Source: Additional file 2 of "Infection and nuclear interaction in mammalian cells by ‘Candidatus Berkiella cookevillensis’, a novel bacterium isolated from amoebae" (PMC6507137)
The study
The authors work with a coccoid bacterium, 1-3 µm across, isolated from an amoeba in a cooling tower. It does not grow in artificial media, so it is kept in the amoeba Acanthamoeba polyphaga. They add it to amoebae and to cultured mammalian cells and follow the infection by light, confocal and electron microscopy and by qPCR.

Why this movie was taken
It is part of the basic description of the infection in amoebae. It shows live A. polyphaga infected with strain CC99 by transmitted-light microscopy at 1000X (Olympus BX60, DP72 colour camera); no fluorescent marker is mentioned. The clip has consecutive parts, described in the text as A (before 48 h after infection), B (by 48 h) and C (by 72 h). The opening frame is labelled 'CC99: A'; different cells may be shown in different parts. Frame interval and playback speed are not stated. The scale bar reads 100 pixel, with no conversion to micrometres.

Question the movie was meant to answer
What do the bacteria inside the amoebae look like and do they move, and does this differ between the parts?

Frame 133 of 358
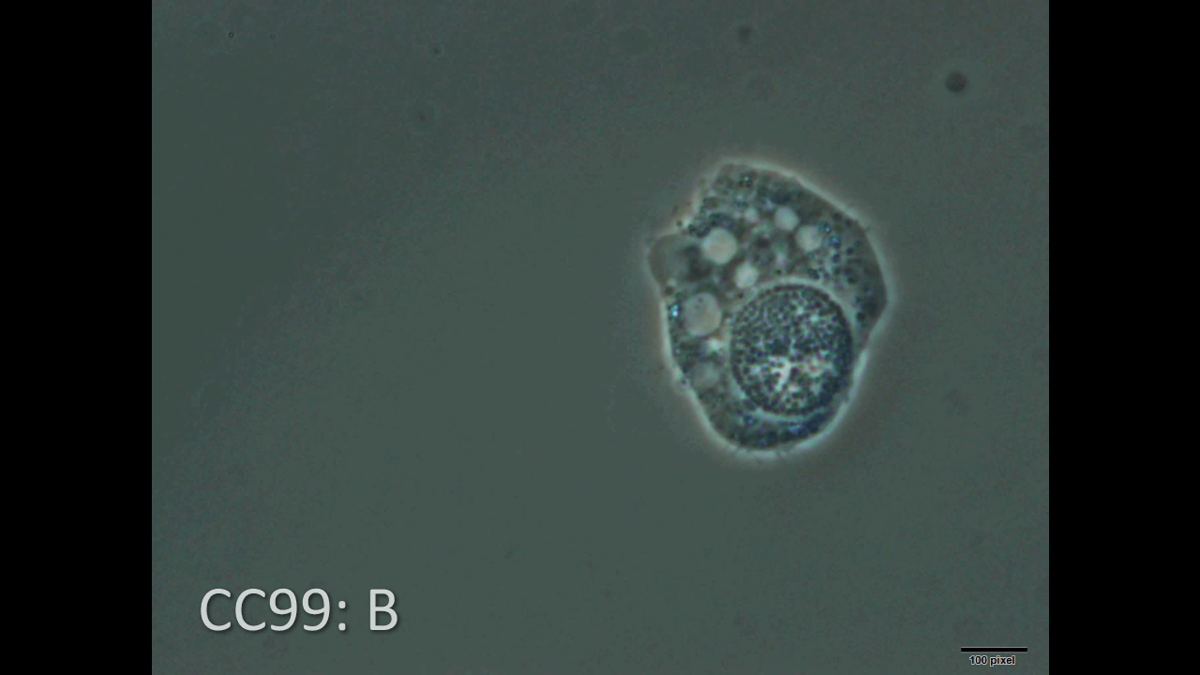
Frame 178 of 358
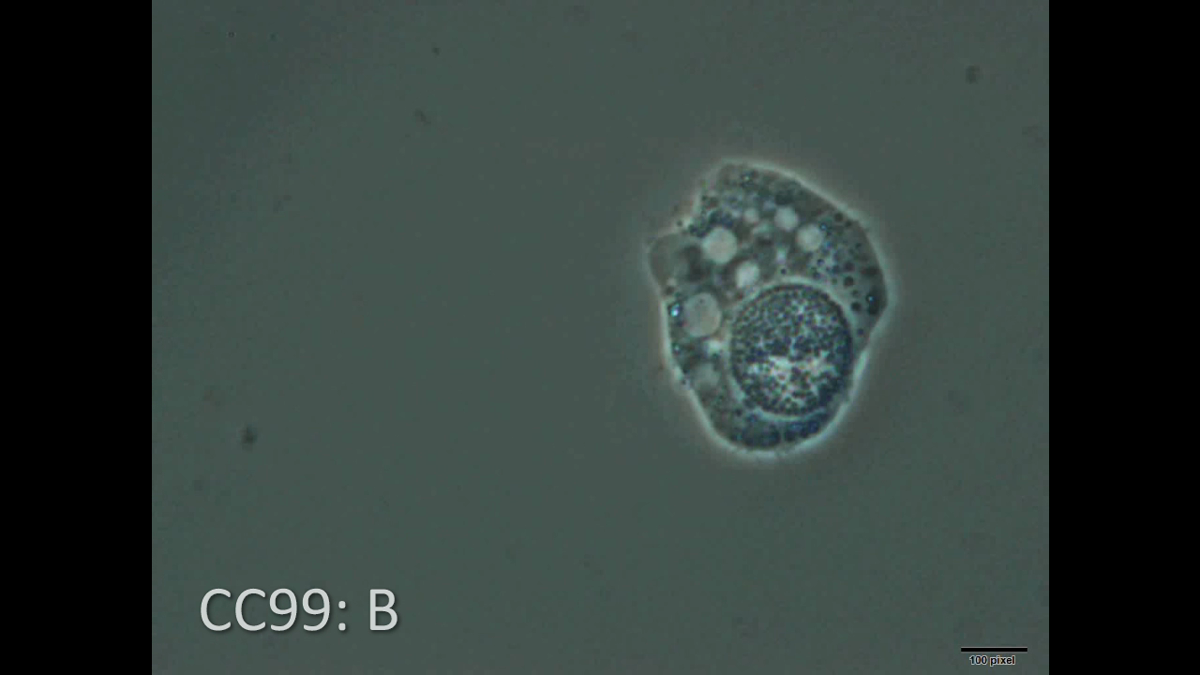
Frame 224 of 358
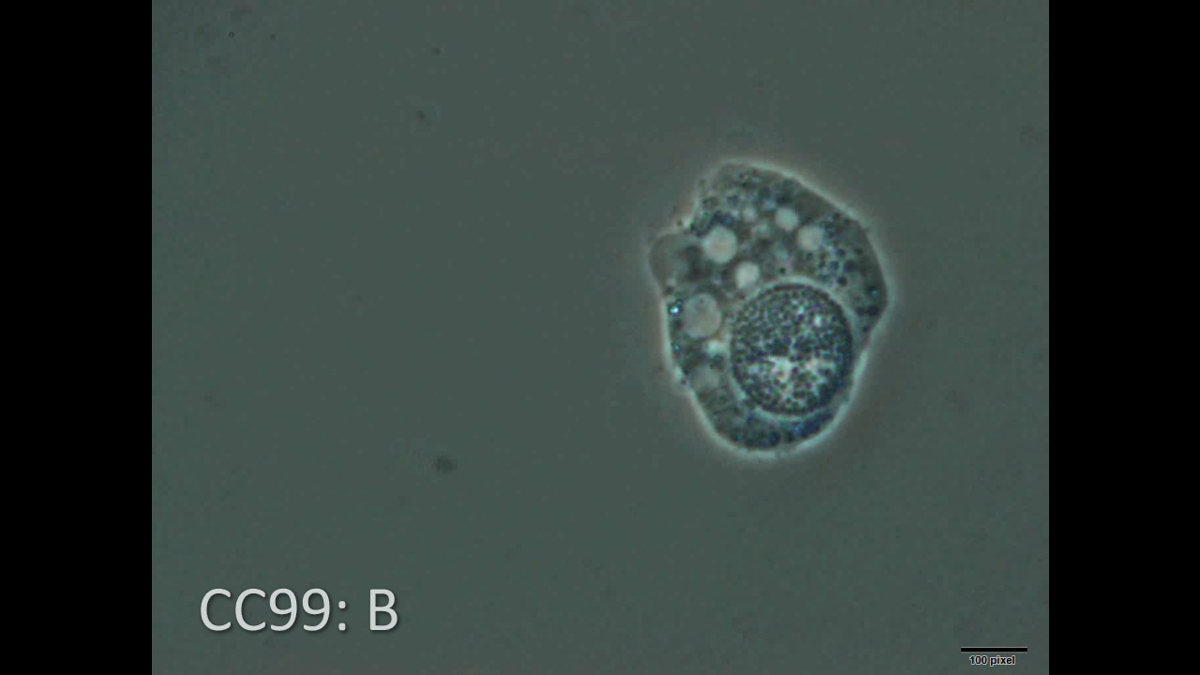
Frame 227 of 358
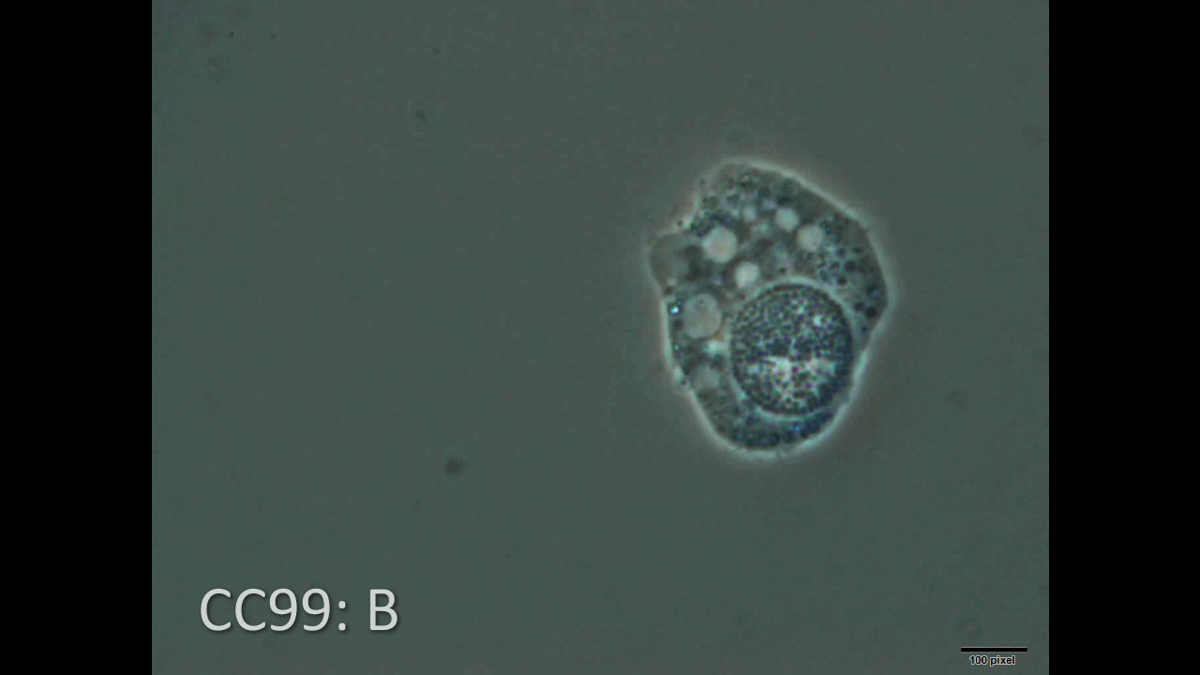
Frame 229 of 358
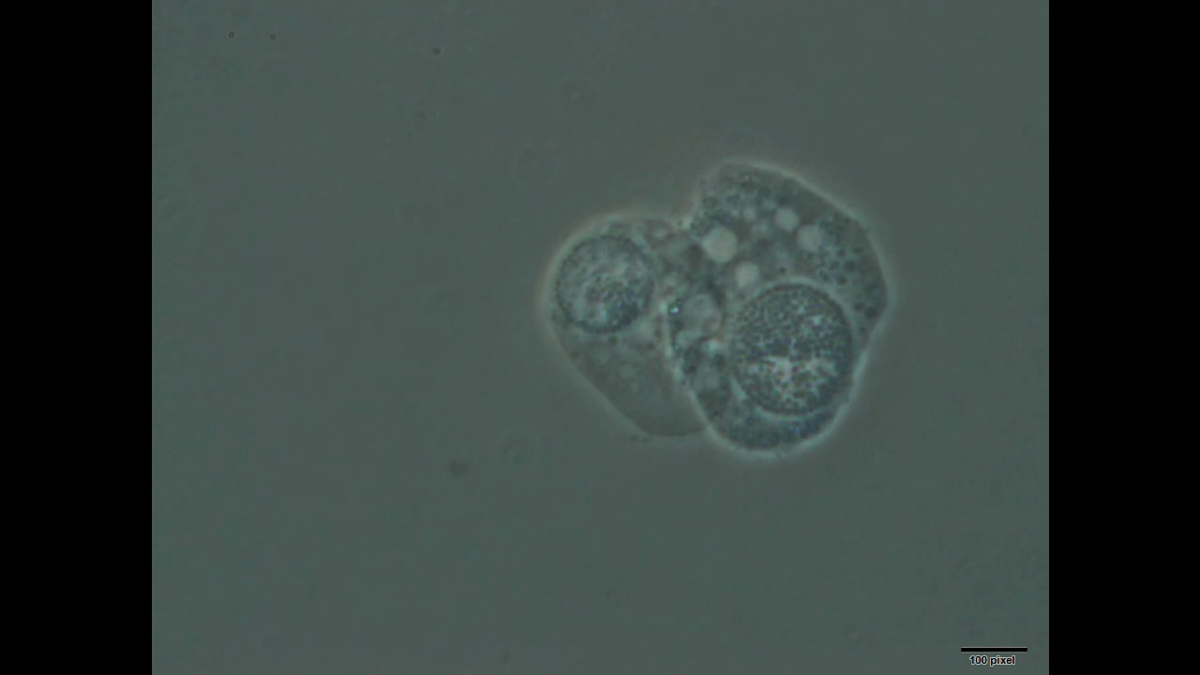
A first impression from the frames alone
Granules move only beside fluid in B but through nearly the whole compartment in C, and looser packing alone may not explain it. Seen: in A the granules keep their neighbours. In B only those beside the pale gap and one small clearing rearrange. In C the pattern outside one wedge changes from frame to frame. Host vacuoles in C stay unchanged, so focus change or drift cannot account for this. Inference: the free cocci in B, which already have fluid beside them, still change far more slowly than those in C. That points to a gain of active motility late in infection, or a drop in fluid viscosity, as well as relief from crowding. Established: CC99 is reported to carry a polar flagellum, and Legionella becomes motile before release. Limits: one cell per part, unknown frame interval, possibly different playback speeds.

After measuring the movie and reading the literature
Bacteria inside amoebae move faster late in infection
In three filmed amoebae, one per stage, the bacteria are nearly still in the first, jostle mainly beside a fluid gap in the second and move rapidly through most of their compartment in the third, as the paper already says; the film cannot tell swimming from passive jostling or from a different filming speed.

The claim rests on three amoebae, one per stage, and two tests it needs cannot be run: the frame interval is not known and there is no killed or de-energised control.

What is seen is clear. Each amoeba holds a large round compartment packed with dark cocci. After duplicate frames are removed, strongly fluctuating pixels fill 0.11 of the compartment in A, 0.26 in B and 0.83 in C. In B the strongest movement is in a pale gap and a small clearing; in C it covers all but a packed wedge. Host vacuoles and background in C change about 200-700 times less than the moving bacteria, so drift, focus and compression are not the cause. Two points qualify the first reader's account: the pattern in A does change slowly, and granules in B's host cytoplasm also move.

The second claim, that bacteria already beside fluid in B are slower than those in C, holds per frame. The moving pattern keeps a correlation of 0.76 after one frame in the B gap but 0.39 in C. Speeding up the B curve four to five times reproduces C. Within the B gap, only two of eight tracks are clearly free; the other six barely move.

That same result weakens the inference of swimming. C looks like faster movement of the same kind. Passive diffusion fits it nearly as well as the best of 36 simulated swimmers. No net circulation was found at any of three radii, though the frame rate is too slow to exclude it. A four- to fivefold difference in filming interval would also match the rates. Against that, all parts share one duplicate cadence, and host material moves no more per frame in C than in B; but these are different cells.

Outside evidence favours motility. The source paper describes nonmotile, then jiggling, then rapid circular bacteria by 72 h, motile for hours after host lysis. A later paper lists flagellar genes and a polar flagellum for this strain, and Legionella becomes motile before release. I put motility plus reduced crowding at about 55%, passive motion about 30%, filming interval about 13%.

The finding is real but is the stated message of this movie. What is added is a map of where movement occurs and a per-frame ratio, from one cell against one. The two other movies opened, z-stacks of mammalian cells, cannot repeat it. Timed filming of many amoebae, with and without an energy poison, would decide.

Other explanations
1. Passive Brownian motion in looser packing and/or thinner fluid, no motility (about 30%). For: simulated diffusion fits C and, at the D tracked in 2 of 8 tracks, the B gap; the needed rise of about 4-6x could come from less neighbour and wall drag. With an assumed 0.1 um pixel and 15 frames/s, a 0.7 um sphere in water would give about 4 px2/frame, enough for C. Against: authors report persistence after release, but with no killed control.
2. Different capture interval or playback in B and C (about 13%, raised after). For: interval unstated, and a 4-5x stretch alone turns the B gap curve into C. It would not explain the wider area of motion. Against: same duplicate cadence; host vacuoles change equally per frame in B and C (0.0035 and 0.0034 of spatial variance at lag 1), and host cytoplasm less in C (0.0058 against 0.0085), where a longer interval predicts more. These are different cells, so this is modest evidence. Suspended particles gave no usable clock.
3. Focus, drift or compression (under 2%). Against: C host vacuoles and background change about 200-700 times less than the moving pixels.
4. Host-driven stirring: unlikely in C, whose host material stays still; plausible for granules in B's cytoplasm, since Acanthamoeba castellanii moves granules actively (PMC5155589).

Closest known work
Nearest: PMC6507137 (opened; source), same movie and same three-step progression in words, attributed to motility; it differs only in having no numbers or map of where motion occurs.
PMC9803151 (opened in passages): flagellar genes and regulators of CC99, motile by one polar flagellum; no movement inside a host in those passages.
PMC4759071 (opened, search words only): genome announcement, no match for flagella or motility.
PMC5955191 (opened in passages): Legionella becomes motile before release and flaA rises late in A. castellanii; same kind of switch, other bacterium, gene expression not movement.
PMC5155589 (opened in passages): active granule movement in Acanthamoeba; bears on the host-stirring rival only.
Left as new: a spatial map and a 4-5x per-frame ratio from 1 cell against 1 cell.

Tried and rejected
Suspended particles as a clock: most tracks were fixed marks, edges or ring features. Wavelength-resolved decorrelation: rates barely depended on wavelength in upper C and at long wavelengths in B, so not diagnostic of diffusion or swimming. Angular kymographs: no net shift. First refresh-frame comparison used the wrong phase for B and C, redone. Simulations: slowly turning swimmers of one speed gave negative correlations C does not show, but slowly turning swimmers mixed with still cells fit; the mixture was not passed to the function in a check and was rerun in a check. My earlier 'sixfold' figure rested on 2 of 8 tracks and a simulation; the direct curve stretch gives 4-5.

